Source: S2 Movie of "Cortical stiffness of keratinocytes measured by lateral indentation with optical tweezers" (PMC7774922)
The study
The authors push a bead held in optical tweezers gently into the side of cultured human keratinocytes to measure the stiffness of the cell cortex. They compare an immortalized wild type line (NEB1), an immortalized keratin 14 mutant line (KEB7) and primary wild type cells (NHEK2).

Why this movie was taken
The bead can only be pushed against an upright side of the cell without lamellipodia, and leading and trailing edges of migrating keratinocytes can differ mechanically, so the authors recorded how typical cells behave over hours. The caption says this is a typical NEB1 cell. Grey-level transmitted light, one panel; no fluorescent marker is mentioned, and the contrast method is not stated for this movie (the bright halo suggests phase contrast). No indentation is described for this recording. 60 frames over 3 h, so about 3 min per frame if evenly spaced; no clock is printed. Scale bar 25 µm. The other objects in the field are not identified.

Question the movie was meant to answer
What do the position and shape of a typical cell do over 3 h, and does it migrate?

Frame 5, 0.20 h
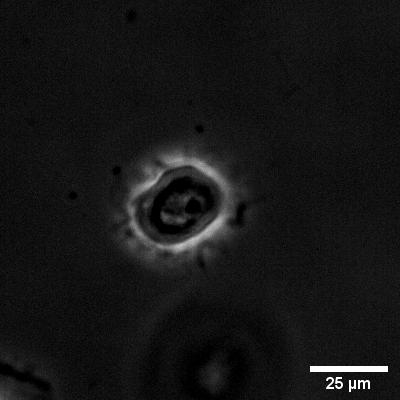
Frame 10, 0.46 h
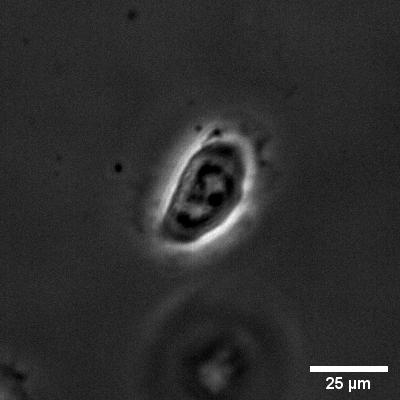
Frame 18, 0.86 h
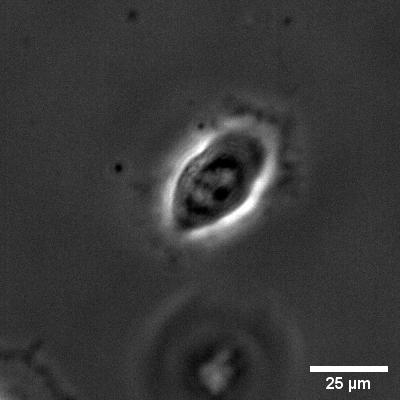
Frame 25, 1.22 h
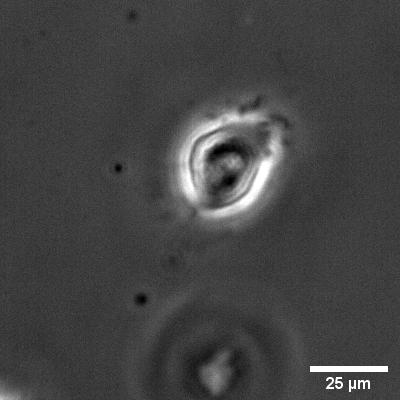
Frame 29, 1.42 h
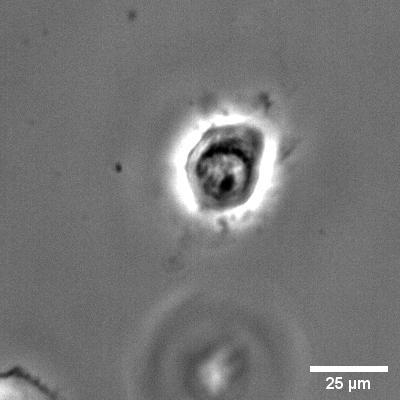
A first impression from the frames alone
The nuclear region seems to turn about half a revolution in one sense while the cell reverses direction several times. Seen: relative to the dense ring, the putative nucleolus lies on one side early (0.05-0.41 h), roughly a quarter turn clockwise as displayed by 1.0-2.0 h, and near the opposite side by 2.69-3.00 h. The drift has one overall sense although the cell reverses repeatedly. From about 1.5 h to the end, the long axis of the nucleolus tilts the same way. The dense crescent moves from the first front's side (0.76-1.32 h) toward a flank and the far side (2.39-2.54 h), and the bright body passes from beside to below the nucleolus between 2.39 and 2.69 h. The notes mention rotation only as a possible contributor at 2.39 h. Known: nuclei rotate in cultured cells through microtubule motors and actin coupling, and keratin and nesprin links normally restrain them. Inference: the nucleus and its organelle shell turn roughly together, which would mean weak anchorage or a steady torque in an NEB1 cell. Nucleolar drift inside the nucleus, or a swap between nucleoli when focus changed, could mimic this.

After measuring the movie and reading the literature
A skin cell's nucleus seems to turn slowly
In one of four cultured human skin cells filmed for three hours, marks in and around the nucleus shifted mainly clockwise, by roughly a quarter to under half a turn, while the cell shuffled back and forth along one axis; this is probably ordinary nuclear rotation, though one optical plane without markers cannot prove it.

One of four NEB1 cells followed shows a large clockwise shift of its nuclear landmarks. The test that would best prove rotation of the whole nucleus came out inconclusive: with the nucleolus masked, texture registration gives -5 degrees at one frame gap and +102 at another. A chromatin marker and z-stacks do not exist for this file.

The cell is a keratinocyte that shuttles about 20 um out and back along one diagonal. Its dark nucleolus can be followed for nearly the whole 3 h. It lies on the right of the nucleus early, at the bottom in the middle, and on the left late. Its bearing moves about 155-160 degrees by frame 57, near 1 degree per minute. Eleven of twelve five-frame increments are clockwise (sign-flip p = 0.0015), with no jump at the focus change of frame 29. The course is unsteady: the bearing swings back about 50 degrees in frames 33-39, when the cell rounds and swings.

Does anything else turn? Two bright patches and a late bright body shift clockwise by 44, 66 and 57 degrees in their own windows, and unmasked registration gives 64-91 degrees. The nucleolar axis turns clockwise by 58 degrees in frames 30-57, but in the first half it turned the other way, from about -20 to -54 degrees. The two patches disagree in frames 8-25 (+74 and +13). The perinuclear crescent turned by about 115 degrees between frames 21-28 and 47-52 and then partly returned; it is poorly defined in several frames. The cell's long axis ended where it began.

The best reading is turning of the nucleus in the plane by very roughly 65-155 degrees, with extra movement of the nucleolus. I give this 65%. Roll out of the plane is the chief rival, nucleolar drift the next. So the net sense is confirmed for the nucleolus, but 'half a revolution' is too much for the nucleus as a whole.

In the other time-lapses, one S4 cell turns about 32 degrees, its neighbour none, and the S3 cell none that I could see. The motion is therefore not shown to be typical.

The cause is untested. Weak anchorage and steady torque have no support here, and no mutant recording exists. Fixed NEB1 cells have tubulin and keratin around the nucleus, which settles nothing.

The passages of the paper that I read do not mention nuclear motion. The nearest paper opened, PMC7067805, films keratin flow in keratinocytes without nuclear rotation in the matched passages. Nuclear rotation in cultured cells is established knowledge, though my searches did not retrieve it. What remains is one unmarked example of a known behaviour.

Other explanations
1. Roll or tumbling out of the plane as the main cause: 20%. For: nucleolus 3-4 px from centre at 59-60, bright body appears abruptly at 46-47, tall nucleus in domed cells, back-swing while the cell swings at 33-39. Against: nucleolus mostly at radius 7-13 px; axis turns in plane in the second half.
2. Nucleolar drift in a non-rotating nucleus: 12%. For: nucleolus turns further than the patches, axis turns the other way early, masked registration -5 deg at gap 1. Against: the bright landmarks move too, masked gap 2 gives +102 deg.
3. Swap of nucleoli or focus artefact: 2%. For: background jumps 63 to 112 at frame 29. Against: continuous tracking, no angular jump there.
4. Turning of the whole cell: 1%. For: brief swing at 34-38. Against: axis returns to its original direction.

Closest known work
Nearest opened: PMC7067805 (passages), live migrating human keratinocytes with inward keratin flow and a keratin cage round the nucleus. Same: cell type, live imaging. Differs: no nuclear rotation in the matched passages. Also opened: PMC3296292 (searched for 'rotat', no match), nesprin links between nuclear envelope and cytoskeleton. Not opened: PMC13743076 (listing only), oscillatory keratinocyte migration in confinement. Rotation of nuclei in cultured cells, through dynein/microtubules or actomyosin, is established knowledge from memory; ten searches did not bring up those papers, so this was not checked. What is left as new: at most one unmarked example in an NEB1 keratinocyte.

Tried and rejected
Automatic ellipse fit of the nuclear ring returned no output; centres were marked by hand and perturbed by 2 px. Debris tracking for drift failed to lock; debris looks fixed by eye only. Nucleolus-masked registration inconsistent. Dark-ring centroid in S4 right unstable; pair vector and texture used instead. Nucleolus-to-patch vectors dropped as proof of whole-nucleus turning, since nucleolar motion alone would turn them.

